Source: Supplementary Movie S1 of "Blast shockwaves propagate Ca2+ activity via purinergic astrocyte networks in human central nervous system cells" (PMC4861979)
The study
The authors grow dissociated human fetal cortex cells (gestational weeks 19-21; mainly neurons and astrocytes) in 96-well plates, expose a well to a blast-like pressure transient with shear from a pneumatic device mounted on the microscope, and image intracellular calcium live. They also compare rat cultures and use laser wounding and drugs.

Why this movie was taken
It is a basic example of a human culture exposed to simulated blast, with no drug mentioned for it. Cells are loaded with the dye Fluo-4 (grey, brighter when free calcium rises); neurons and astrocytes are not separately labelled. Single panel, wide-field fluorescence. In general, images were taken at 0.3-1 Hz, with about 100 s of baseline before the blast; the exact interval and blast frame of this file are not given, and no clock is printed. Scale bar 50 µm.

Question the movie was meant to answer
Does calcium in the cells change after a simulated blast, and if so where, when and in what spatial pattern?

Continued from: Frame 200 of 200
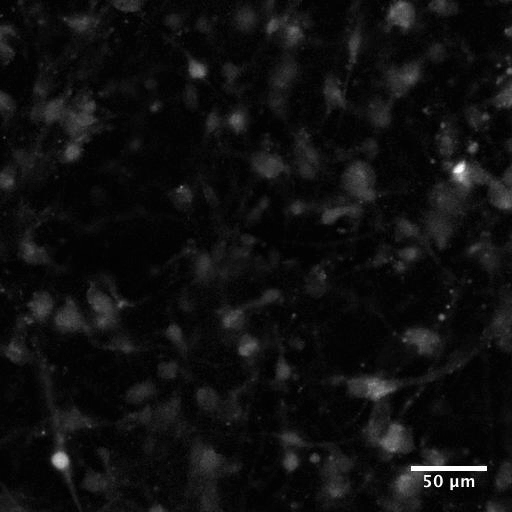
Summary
Neurons and glia keep cytosolic calcium low with pumps, exchangers and ER uptake, so brief entry or release produces a sharp Fluo-4 rise. The culture rested through frame 29 (about 28-93 s at the stated rates). At frame 30, central cells within about 60 µm of one another's centre, plus a few outliers, raised calcium with their processes, and one small dim body nearby vanished for good. Frame 31 brought a ring of cells around them, frame 32 the periphery including the upper-left cluster, and frames 33-34 the far margins, with one straggler at frame 37. The front moved about 70 µm per frame. Clearance then outpaced supply: the average rise was half gone by about frame 38, at 17% by frame 46 and about 3% by frame 78. No second round followed, although one thin process gave small signals of its own near frames 146 and 192. From about frame 40, beads formed along fine processes between two early responders and stayed. The trigger was probably the blast; entry, ER release and relay through ATP, gap junctions or synapses remain unseparated.

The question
The movie answers largely. Calcium clearly changes: many, but not all, cells respond in somata and processes, as frames 30-34 show against the quiet frames 1-29. The pattern is an outward wave: time of onset increases with distance from the first central group, with some cells early or late for their position. If the 29 quiet frames are the stated 100 s baseline, frames are about 3.4 s apart and the wave runs at about 21 µm/s, close to the 9-23 µm/s reported for mechanically started astrocyte waves (PMC5640625). Earlier work with such a pneumatic device also found that the calcium response propagates rather than appearing everywhere at once, and needs shear (PMC3387147). Timing relative to the blast cannot be measured, because neither blast frame nor interval is given. Without an unexposed control here, a spontaneous wave cannot be fully excluded, but the body lost at onset favours a mechanical event.

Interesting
1. Fine processes that were nearly smooth at rest became beaded between about frames 36 and 60 and stayed so. Stress-induced varicosities are likely, since mechanical stress causes them in cultured axons, probably through TRPV4 (PMC7886671). Confidence is high for the beads, low for the cause. Image a membrane or cytosolic marker, stain for tau and MAP2, and block TRPV4.

2. The wave starts in the centre, yet a soma about 150 µm away rises in the same frame, and the bipolar cell never does. Several origins, or shear acting directly on a few sensitive cells, could explain this. Confidence is high for the outward order, low for the route. Image at 10 Hz or faster, with apyrase or P2 antagonists, gap-junction blockers, or tetrodotoxin plus glutamate antagonists, and use ionomycin to test whether the bipolar cell can respond.

3. One thin process that joined the first responders later gave two small signals without its neighbours, while the rest of the field stayed equally sharp. Local activity in an axon or glial process is likely. Confidence is moderate. Test with tetrodotoxin, a longer unexposed recording and a process-specific calcium indicator.

